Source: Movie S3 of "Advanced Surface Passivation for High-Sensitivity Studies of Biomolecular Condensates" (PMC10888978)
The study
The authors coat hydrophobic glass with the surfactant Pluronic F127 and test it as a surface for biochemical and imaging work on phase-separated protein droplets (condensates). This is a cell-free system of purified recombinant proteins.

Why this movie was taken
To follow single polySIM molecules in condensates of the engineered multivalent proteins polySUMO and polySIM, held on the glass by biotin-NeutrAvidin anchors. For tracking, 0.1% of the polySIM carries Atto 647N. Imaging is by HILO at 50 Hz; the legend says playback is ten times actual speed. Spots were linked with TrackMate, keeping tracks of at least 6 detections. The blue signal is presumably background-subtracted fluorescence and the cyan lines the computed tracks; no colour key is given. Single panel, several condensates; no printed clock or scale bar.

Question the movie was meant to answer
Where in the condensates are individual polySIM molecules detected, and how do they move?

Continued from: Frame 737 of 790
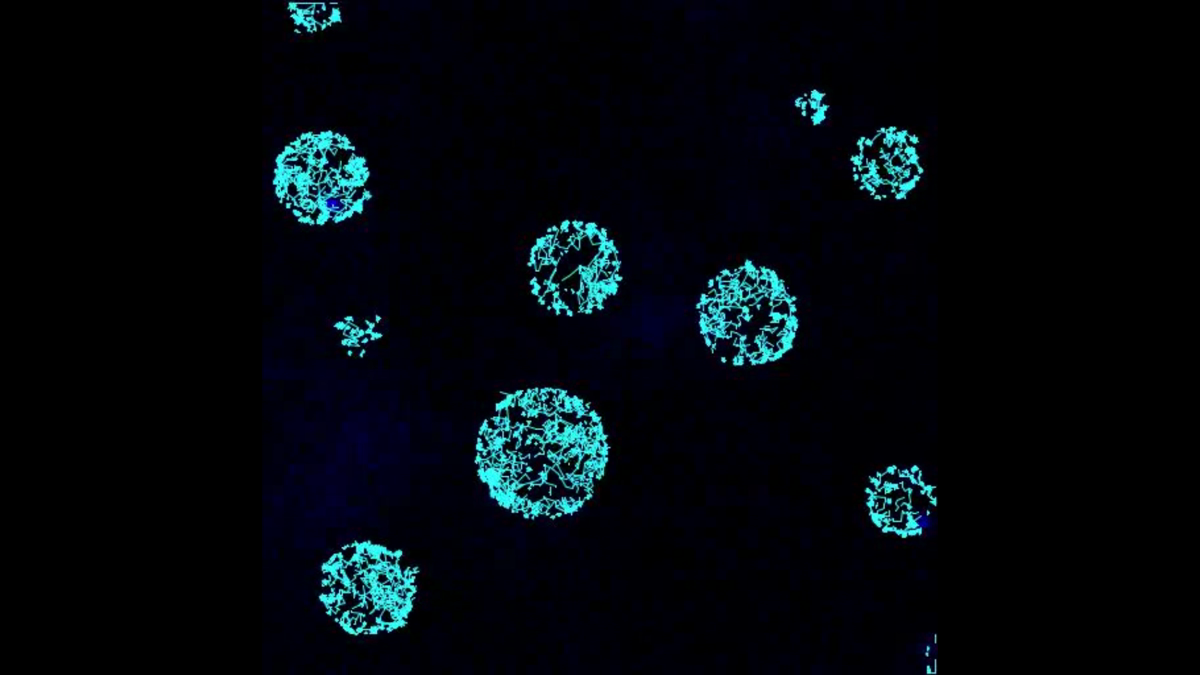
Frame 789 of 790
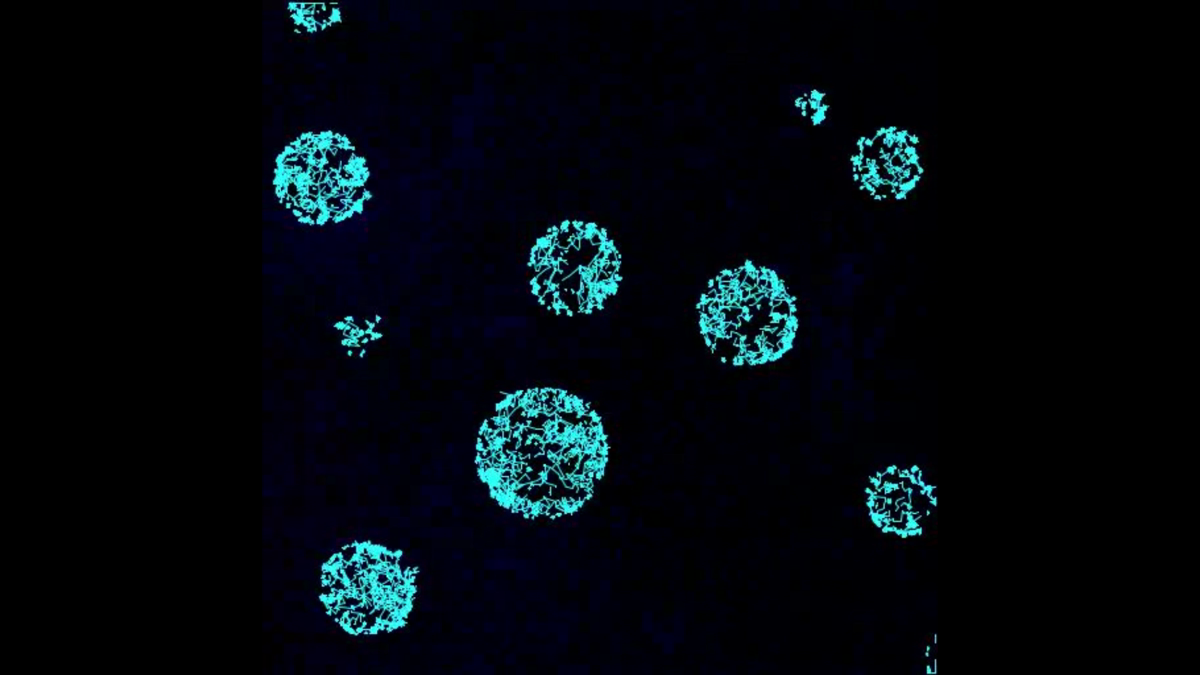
PolySIM is still mobile in the dense phase at the end, even with few labels visible. The lower-left droplet gains most: near the end, new connected paths cross the left half of its middle in a short burst. In the droplet just above the centre, long paths run from the left rim into the middle-left, an area that had been nearly bare, and a dense knot thickens at its upper-left rim. Its middle remains sparser than its neighbours', but mobile chains do enter from that side too.

The bright label in the lower part of the upper-left droplet vanishes almost at once and leaves only a tiny spot, and the one at the right-edge droplet's lower-right rim disappears without adding a track. Such losses could reflect movement out of focus, blinking or bleaching, so they do not measure binding lifetime. A faint spot below the small left-hand group also vanishes without a track, probably a free molecule that did not stick to the Pluronic-coated glass.

Overall, polySIM is detected at rims and in interiors. In the companion movies, mobile tracks cover core and rim about equally, while immobile tracks cover the rim about seven times as densely as the core. That fits a liquid network through which many chains move while a second population is held near the droplet surface. Whether the surface holds them by tighter SUMO binding, adsorption or anchoring, or whether side-wall geometry makes them look still, remains unresolved.

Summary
PolySUMO and polySIM form dense droplets through many weak, reversible SUMO–SIM contacts (single-module KD 15–20 µM, PMC10859935), so a chain should move by releasing and re-forming contacts. Times are frame numbers, because the movie has no clock and its sampling relative to the 50 Hz acquisition is unknown.

At frame 3, fewer than twenty labelled polySIM molecules were tracked, mostly along compact paths. By frame 69, accumulated visits traced droplet edges; by 137, long paths crossed the largest droplet's interior. Between 337 and 437, mobile polySIM filled the lower-left droplet's core, while a dense knot built at the largest droplet's lower-left edge. By 537, one long segment entered the sparse middle of the droplet just above the centre. Near frame 605 the background dropped abruptly. From 637 to 737 new track pieces appeared less than half as often as in the previous hundred frames, and visible spots fell from about six to two or three at a time. Bleaching or changed imaging could cause this; overlap alone could not. Short bursts of new paths still appeared in two droplets before 789.

New rim tracks kept landing on the same circles, consistent with working anchors. In the companion anchor-density movie (Movie S2), droplets with no anchor or 0.1 µg/ml left most of their starting area within 30 s, while those at 1 µg/ml or more stayed almost fully in place. No tracks were drawn outside the droplets and a few small groups, as expected from strong partitioning and a passivated surface, although the six-detection filter also hides fast free molecules. Growing track density is cumulative, not evidence of droplet growth.

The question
The movie answers this partly, and its companions sharpen the answer. PolySIM is detected almost entirely within droplets, at rims and in interiors. Movement is of two kinds. Movies S5 and S6 draw the immobile and mobile tracks of this same field separately: across seven droplets, immobile tracks cover the outer rim about seven times as densely as the core (37% against 5% of the area), while mobile tracks cover both about equally (42% and 46%). The early edge outline (frame 69) therefore owes most to immobile molecules, and the later interior filling (frames 137–437) to mobile ones. Some mobile tracks also run along rims, as by frame 237. Movie S4, which carries a clock, shows one molecule wandering while its neighbour stays put for over 400 ms. This movie does not give diffusion coefficients, binding lifetimes or the true fraction of molecules at the edge, because tracks overlap, carry no time code and depend on focus and linking.

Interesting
1. Immobile polySIM concentrates at rims while mobile polySIM does not. An optical preference for edges should affect both, so a held population near the droplet surface is likelier; chains moving in depth along a steep side wall could still look immobile. In FUS condensates with guest molecules, slow nanodomains were also found more often at the surface (PMC12047979). I am confident of the pattern, less of its cause. Three-dimensional tracking at several heights, corrected for detection probability, would separate these.

2. PolySIM built a dense knot at the largest droplet's lower-left edge (frames 337–437), drawn among the mobile tracks. This could be a local cluster of SUMO contacts, confinement near an anchor or one long-lived label. I am moderately sure that it is a real hotspot. Separating tracks by molecule, labelling the anchors, and testing SIM-binding mutants would help.

3. The droplet just above the centre kept a sparser middle to frame 789 (about a third of its core covered), although late paths entered it, while the lower-left droplet, of almost the same size, filled to about two thirds. Shape, focus or chance seem likelier than a different network; my confidence in a material difference is low. Bulk-label z-stacks, repeated tracking at other focal planes and FRAP of both droplets would test it.

